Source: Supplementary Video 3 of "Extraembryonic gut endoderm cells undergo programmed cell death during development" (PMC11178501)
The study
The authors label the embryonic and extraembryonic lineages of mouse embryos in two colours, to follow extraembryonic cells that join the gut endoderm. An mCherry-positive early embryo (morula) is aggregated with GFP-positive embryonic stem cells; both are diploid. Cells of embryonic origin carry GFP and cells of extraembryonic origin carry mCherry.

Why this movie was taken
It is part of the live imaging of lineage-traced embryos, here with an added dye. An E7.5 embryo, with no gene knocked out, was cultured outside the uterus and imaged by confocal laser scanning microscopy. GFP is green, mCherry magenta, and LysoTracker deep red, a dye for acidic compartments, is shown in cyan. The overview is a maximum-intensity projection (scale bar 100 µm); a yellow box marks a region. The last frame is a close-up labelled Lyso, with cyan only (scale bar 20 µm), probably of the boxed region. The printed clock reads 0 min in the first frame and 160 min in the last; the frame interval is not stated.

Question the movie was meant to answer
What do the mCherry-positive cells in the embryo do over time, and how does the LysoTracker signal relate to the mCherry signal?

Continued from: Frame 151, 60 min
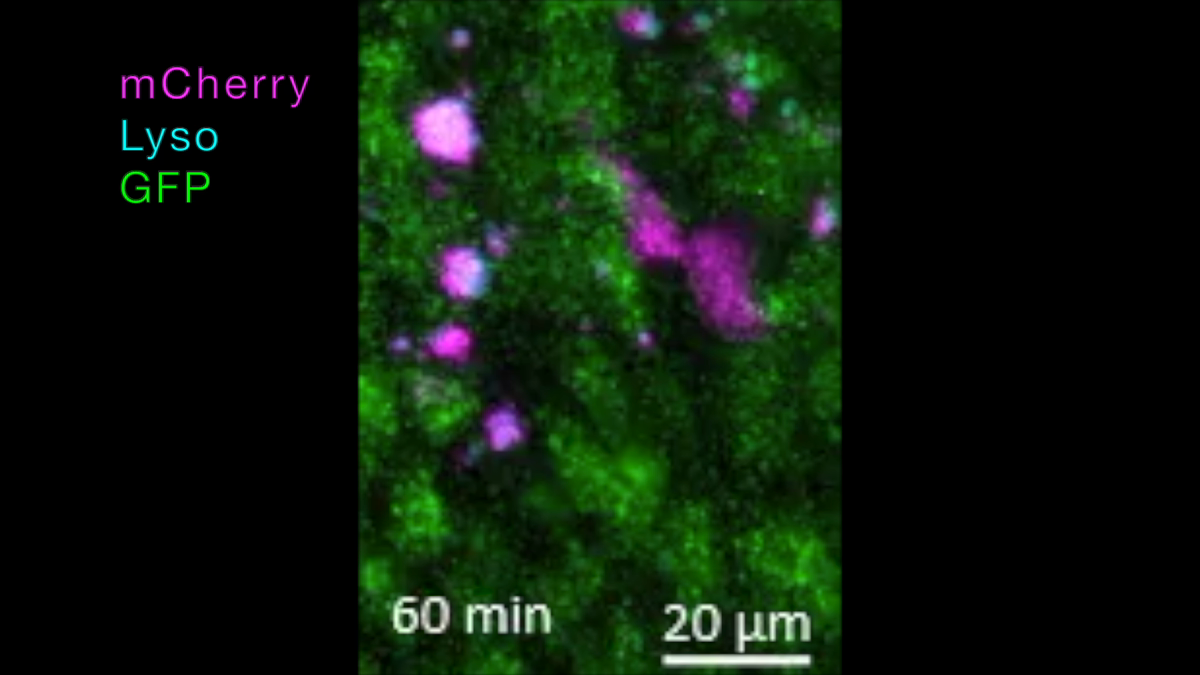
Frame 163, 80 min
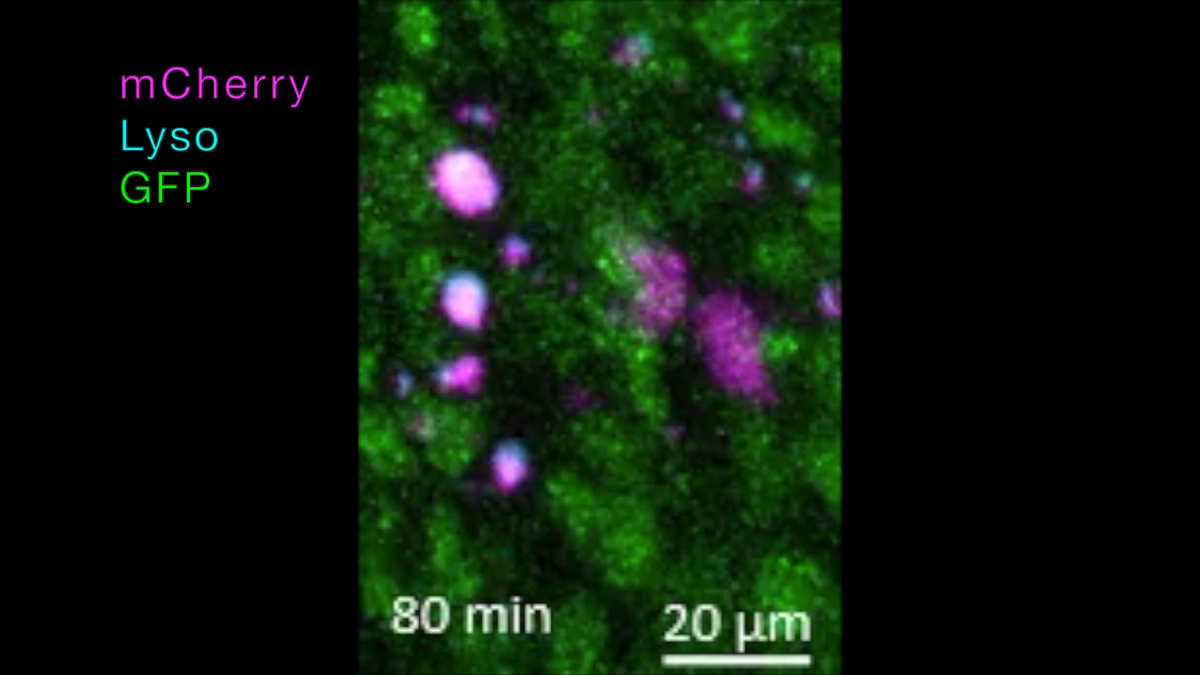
The last of the three pieces to acidify is now doing so: the middle body, still mainly mCherry at 60 min, gains a small LysoTracker spot on one side. The upper piece and the older round body, smoother and more oval, carry more LysoTracker than at 60 min, and in the round body both signals overlap throughout. The lower piece has also gained LysoTracker, seen as a cap over an mCherry-rich end. The caps do not show that acid starts at the margin, because LysoTracker and mCherry are offset by about 1 µm; lysosomes fusing with engulfed debris remain a plausible cause.

A narrow gap now parts the two elongated mCherry cells, supporting two cells rather than one fragmenting. The upper one has lost its taper and become shorter and broader, and its mCherry is mottled with GFP, probably through spreading or a neighbour overlapping it in projection. Neither cell shows clear LysoTracker.

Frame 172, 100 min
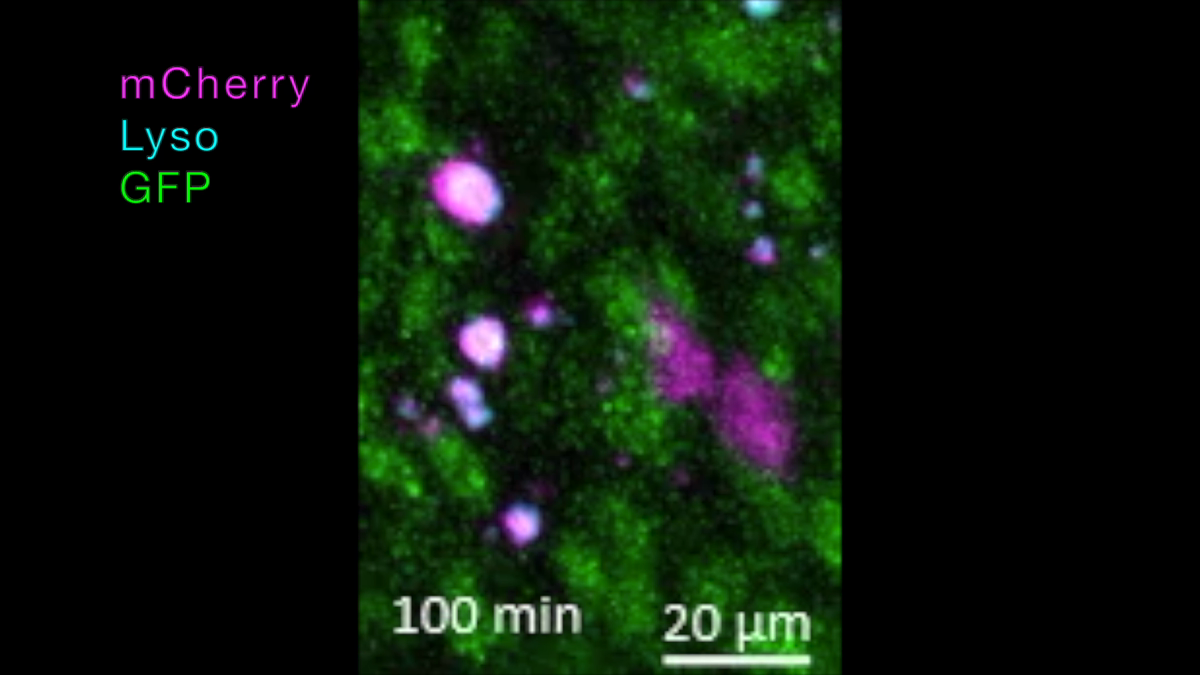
Acidification now reaches all three pieces of the dead extraembryonic cell. The middle piece, which had only a LysoTracker spot on one side at 80 min, carries the dye throughout and has become two small joined lobes with slightly weaker mCherry. Its phagosome, if it is one, has probably matured quickly and may be splitting or resolving into smaller compartments. The upper piece now shows even overlap of both signals. The older round body stays large, with LysoTracker stronger along one side.

The two elongated mCherry cells touch again and show no clear LysoTracker. The upper one has regained its taper, so its earlier change was reversible reshaping or overlap.

These living cells shift about 10 µm, the upper piece about 6 µm and the round body only about 1 µm. Whole-embryo drift alone cannot explain that; the tissue is probably deforming, or its layers are sliding past each other.

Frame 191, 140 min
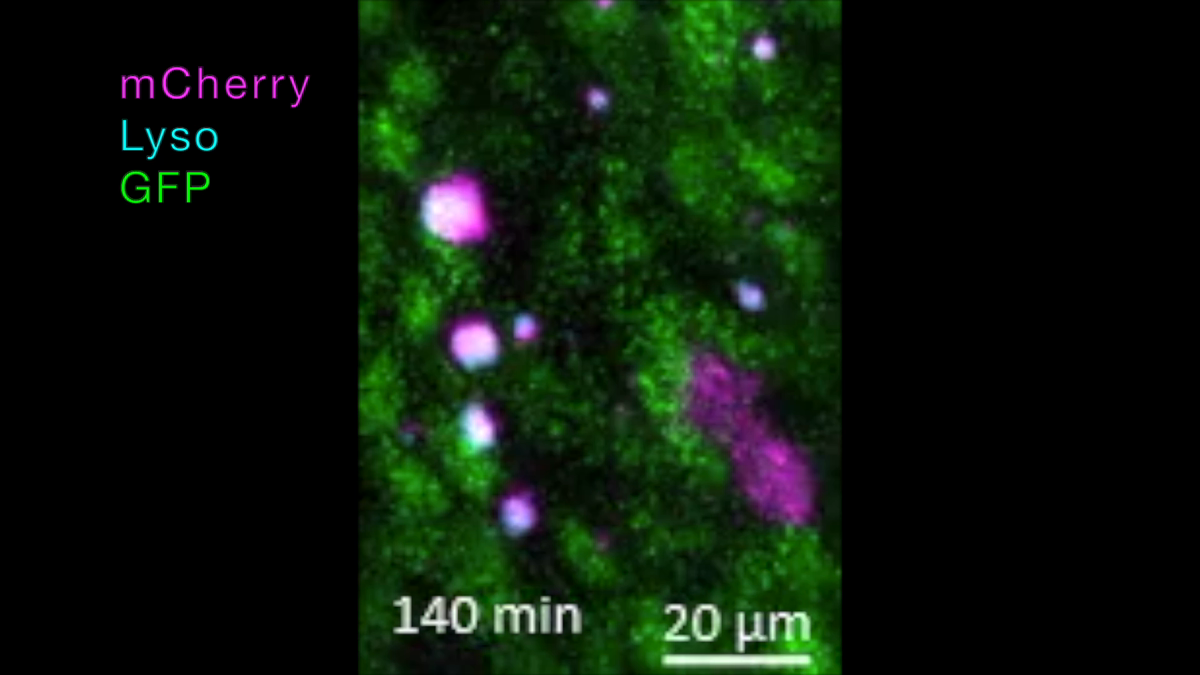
Clearance is now uneven: several of the smallest specks fade while the large fragments persist. Two dim specks beside the chain and part of a row of specks near the living cells become faint by 140 min, perhaps through completed digestion, though drifting out of focus would look similar. Size is not the only factor, because a small body of about 3–4 µm next to the upper piece keeps both signals. The round body and upper piece barely shrink and keep both signals.

The middle piece stays two-lobed at 120 min but is one compact oval by 140 min, rich in LysoTracker, so the splitting suggested earlier is not supported; two compartments fusing or overlapping fit better. It also moves about 3–4 µm from the upper piece toward the lower one, consistent with separate compartments or carrier cells. LysoTracker caps have changed sides, most clearly on the round body, so rotation, or movement between channel acquisitions, may produce them.

The two elongated mCherry cells stay whole without clear LysoTracker and travel another 7 µm or so together, while the round body and upper piece move 3 µm or less, supporting sustained tissue deformation or sliding.

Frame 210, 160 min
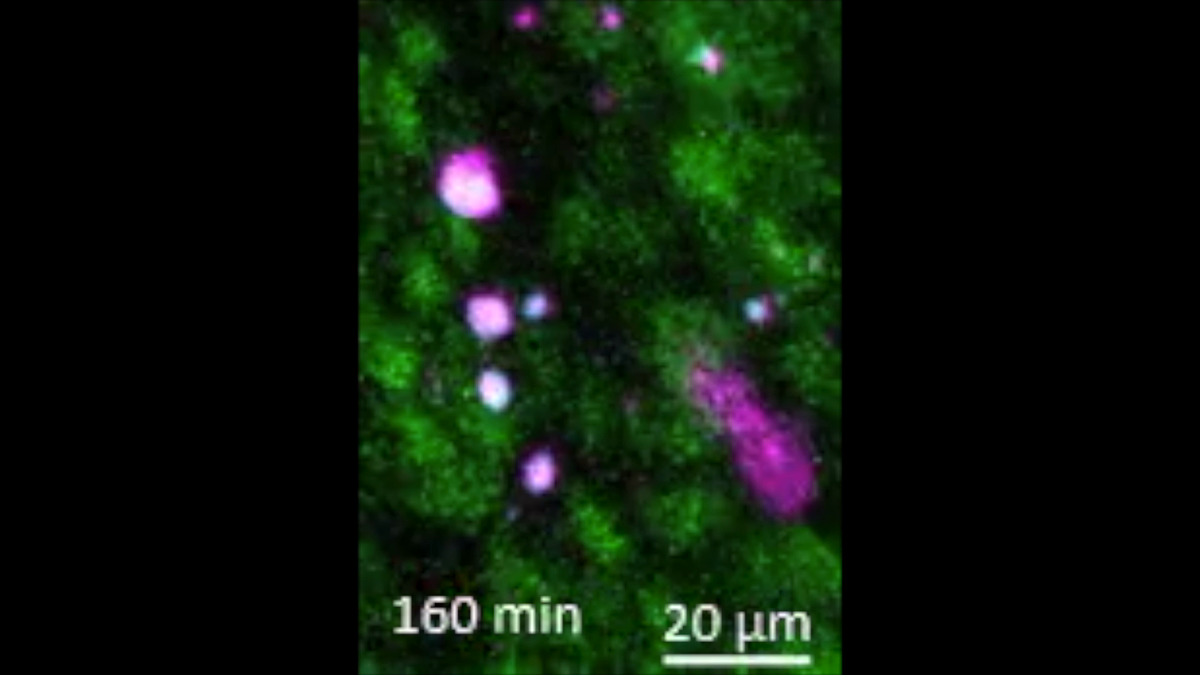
By the end of the recording, the dead cell has become stable acidic debris, while the living extraembryonic cells still reshape without acidifying. The round body and all three pieces persist with both mCherry and LysoTracker; the pieces are only slightly more compact, so digestion of mCherry remains slow more than two hours after fragmentation. The upper piece loses its LysoTracker cap and regains even overlap. Because several fragments shift their cap or fringe together, movement between channel acquisitions probably explains much of this edge pattern.

The two elongated cells now form one narrower, tapered outline, dimmer and mixed with GFP at the upper tip, perhaps from overlap with an embryonic neighbour. They stay nearly in place while the debris travels about 4–6 µm and its chain shortens slightly. The mobile and still partners have thus exchanged roles, which fits uneven tissue deformation better than directed migration of the living cells, though stage or embryo drift contributes.

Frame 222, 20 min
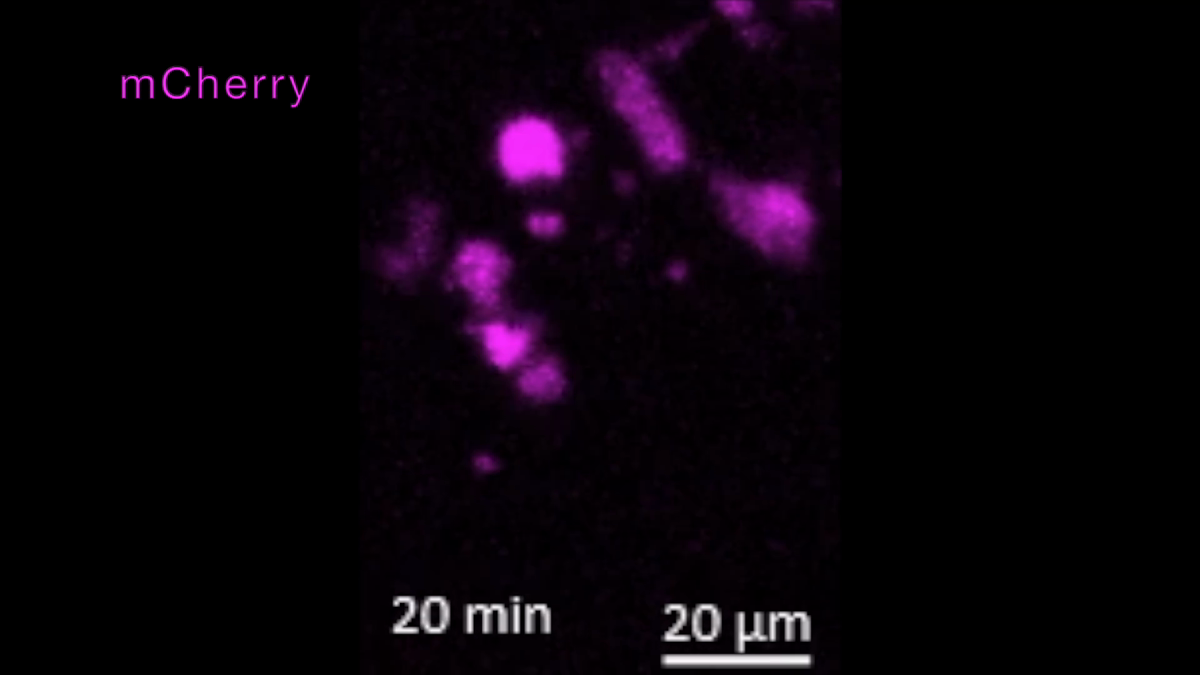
The mCherry-only replay returns to the start and shows the extraembryonic cell shrinking as it breaks up, without the acid dye confusing its outline. At 0 min its cytoplasm holds small dim hollows, perhaps the vacuoles typical of visceral endoderm, and tapers at one end. By 20 min the roughly 33 µm cell has become a chain about 26 µm long: the upper piece sends a tail toward the brighter, angular middle one, which touches a dimmer third. Separation is therefore still incomplete, as expected partway through apoptotic fragmentation. A faint, diffuse mCherry patch also appears beside the upper piece, possibly a detached remnant or another cell coming into focus.

The round body stays intensely mCherry-positive, showing that its first LysoTracker arises before any evident protein loss, although saturation could hide a modest decline. The round body shifts about 7–8 µm and the fragmenting cell about 14 µm, while the two living cells move only about 2 and 4 µm, so uneven tissue deformation is already under way.

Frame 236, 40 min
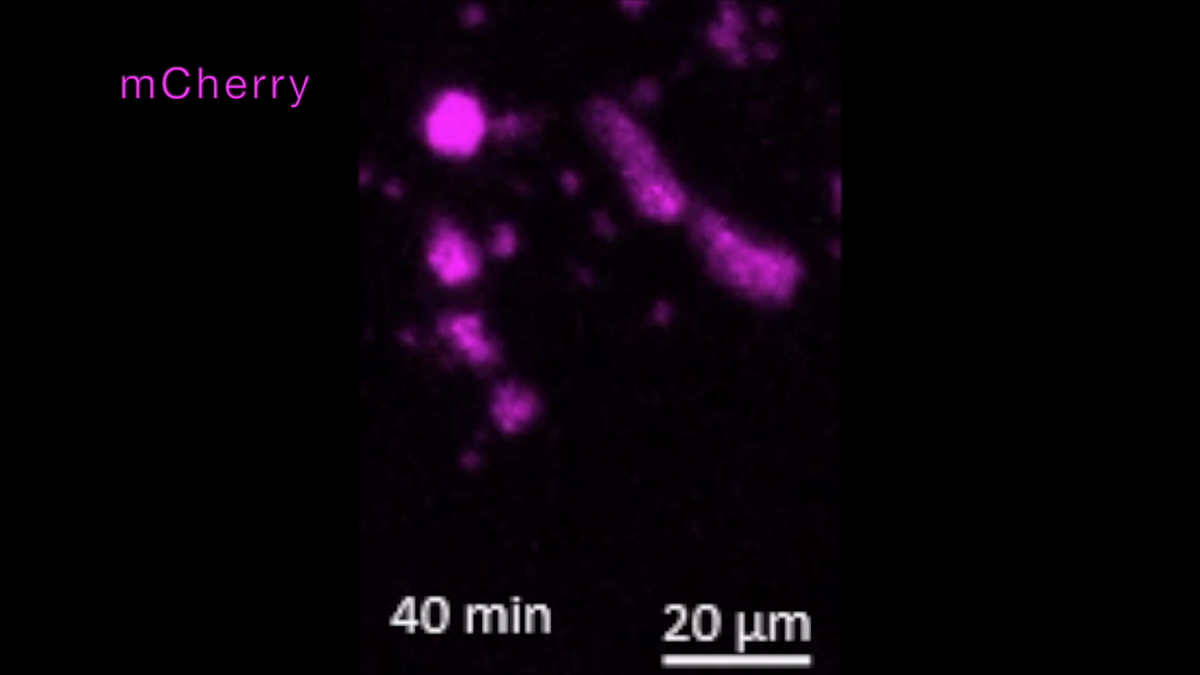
The dead extraembryonic cell finishes separating into independent fragments, which spread apart before the earlier LysoTracker views showed much acid in them. The bridge between the upper and middle pieces is gone, and the lower piece moves from about 7 to 11 µm from the middle one (centre to centre). The upper piece becomes more compact and brighter, probably still condensing. The middle piece dims and turns mottled, perhaps through leakage, further breakup or a focus shift; acidic digestion is an unlikely cause this early.

The diffuse patch beside the chain disappears, with only small specks nearby, so it either fragmented or left the focal range.

The two living cells narrow the gap between them to near contact, and the broader one draws out into a tapered shape. They shift about 7–8 µm backward, level with the chain's lower end, while the round body moves about 10 µm roughly at right angles to them, toward the midline. Such divergent movement rules out uniform embryo drift and supports tissue shear or sliding between layers, which may also pull the fragments apart.

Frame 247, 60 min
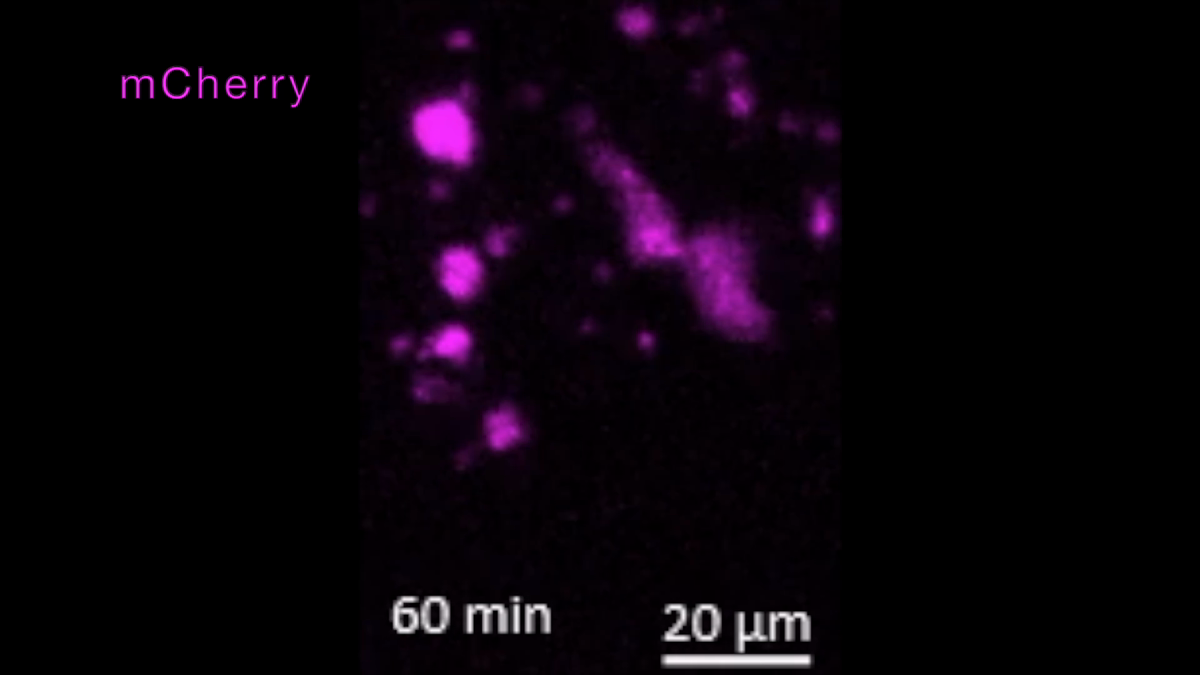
The dead extraembryonic cell's pieces keep condensing after they separate, and they hold on to their mCherry as acidification begins. The upper piece rounds into a smooth body. The middle piece, dim and mottled at 40 min, becomes a small bright body with a faint irregular patch beneath it. Simple leakage now explains its earlier dimming poorly; further breakup with condensation, or a focus shift, fits better. In the earlier merged view, the lower piece already carried LysoTracker throughout at 60 min, yet its mCherry remains easy to see here, so acidity precedes any obvious protein loss.

The middle piece draws about 2 µm nearer the upper one and as far from the lower, consistent with independent fragments or carriers.

The two living cells now touch. The lower one turns more upright and broadens at the contact, while the upper one thins toward its far tip. They travel about 5–6 µm, but the round body only about 2 µm, so uneven tissue deformation or sliding continues.

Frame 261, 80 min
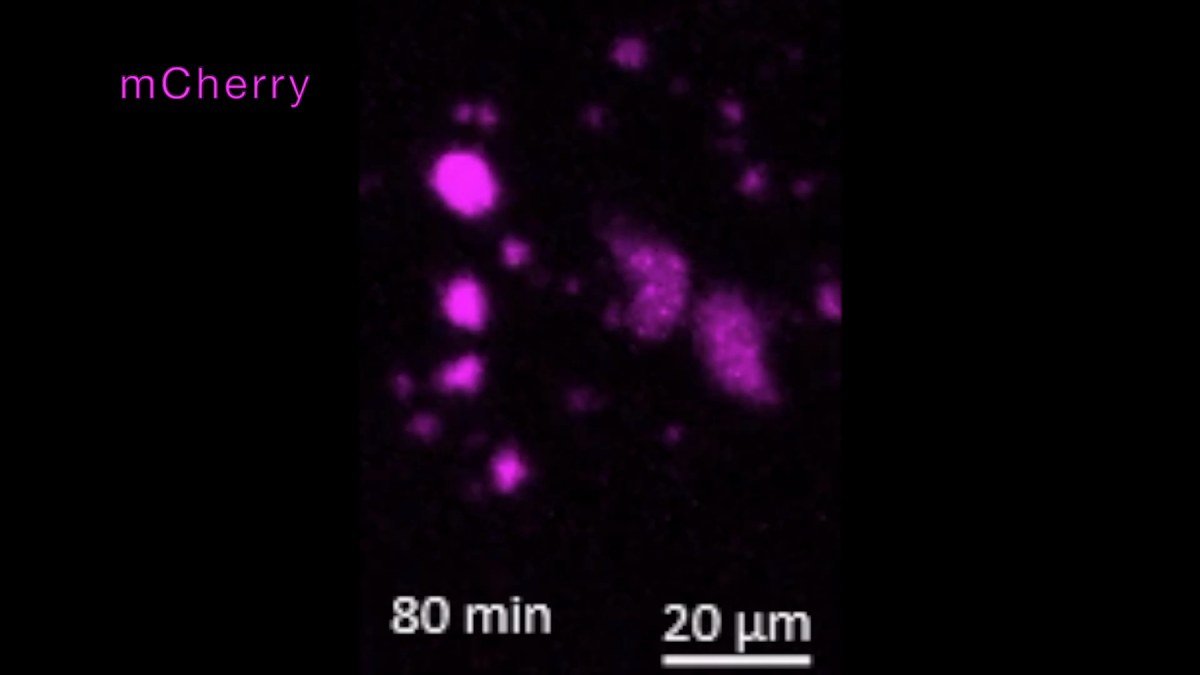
The living extraembryonic cells reshape without fragmenting, while the dead cell's pieces stay condensed and keep their mCherry. The upper living cell shortens from about 24 to 18 µm and broadens, but its total mCherry and its projected area hardly change, as expected if intact cytoplasm is redistributed and none is lost. Its mCherry is itself granular, with small bright puncta, so an overlapping GFP-positive neighbour alone does not explain the mottling noted earlier at 80 min. The puncta may be vesicles, but similar grain in the lower cell could partly be noise. A narrow gap again separates the two cells.

The upper debris piece and round body stay bright although both carry LysoTracker by now, so acidity has not visibly depleted mCherry. The irregular patch beneath the middle piece probably tightens into a small speck, consistent with continuing breakup.

All these structures now move the same way, the living cells about 9–10 µm, the round body 8 and the chain 4–6. Shared drift therefore contributes, with uneven tissue deformation on top.

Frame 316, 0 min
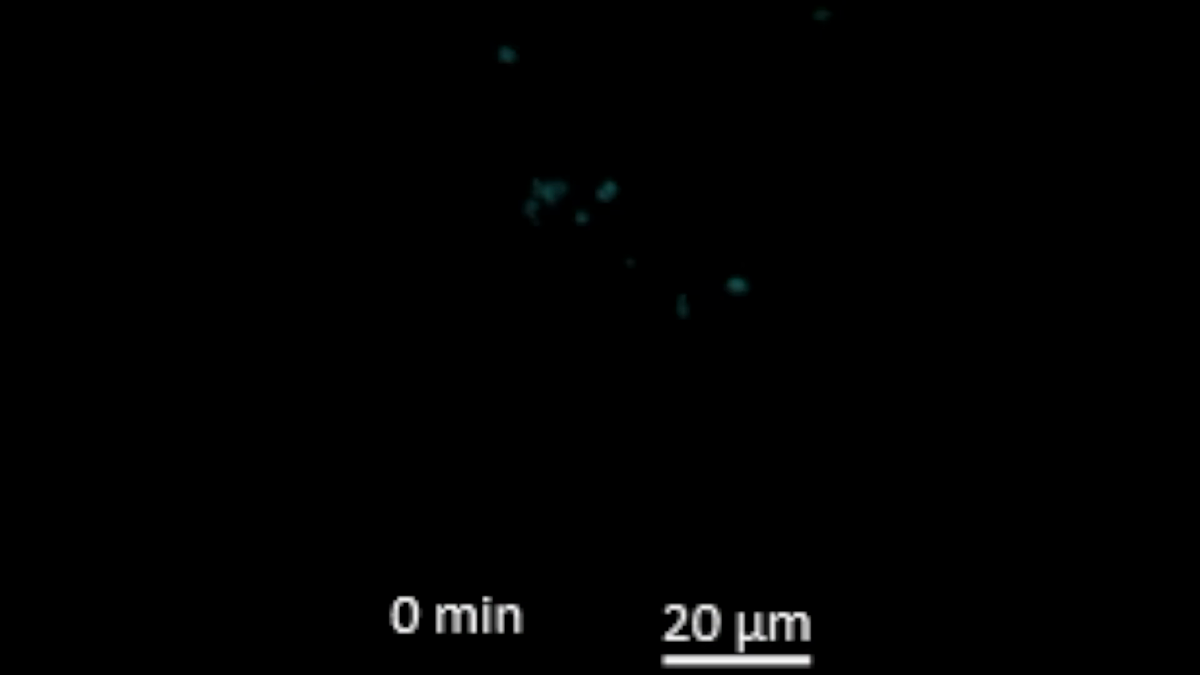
The dead extraembryonic cell's pieces persist to 140 min as compact debris, while the living pair reshapes and stays whole. The middle piece becomes two-lobed at 100 to 120 min and a single oval by 140 min. Because both lobes contain mCherry, a mCherry-free lysosome docked alongside does not explain the shape; two debris compartments fusing or overlapping fits better. The upper piece and round body keep their size and strong mCherry, though saturation could hide modest digestion, while faint specks beside the chain largely disappear. The upper living cell broadens and dims, probably by spreading or shifting depth.

The LysoTracker-only replay then returns to 0 min, so the near-dark view is an earlier time, still fading in, not lost acidity. Acid is confined to scattered specks about 1–3 µm across and one small arc of specks. The arc lies within the outline of the round body, so that body has probably just begun to acidify, while the cell that will break up shows none. The other specks are probably ordinary lysosomes or small debris compartments. This supports acidification of the large debris as a later step.

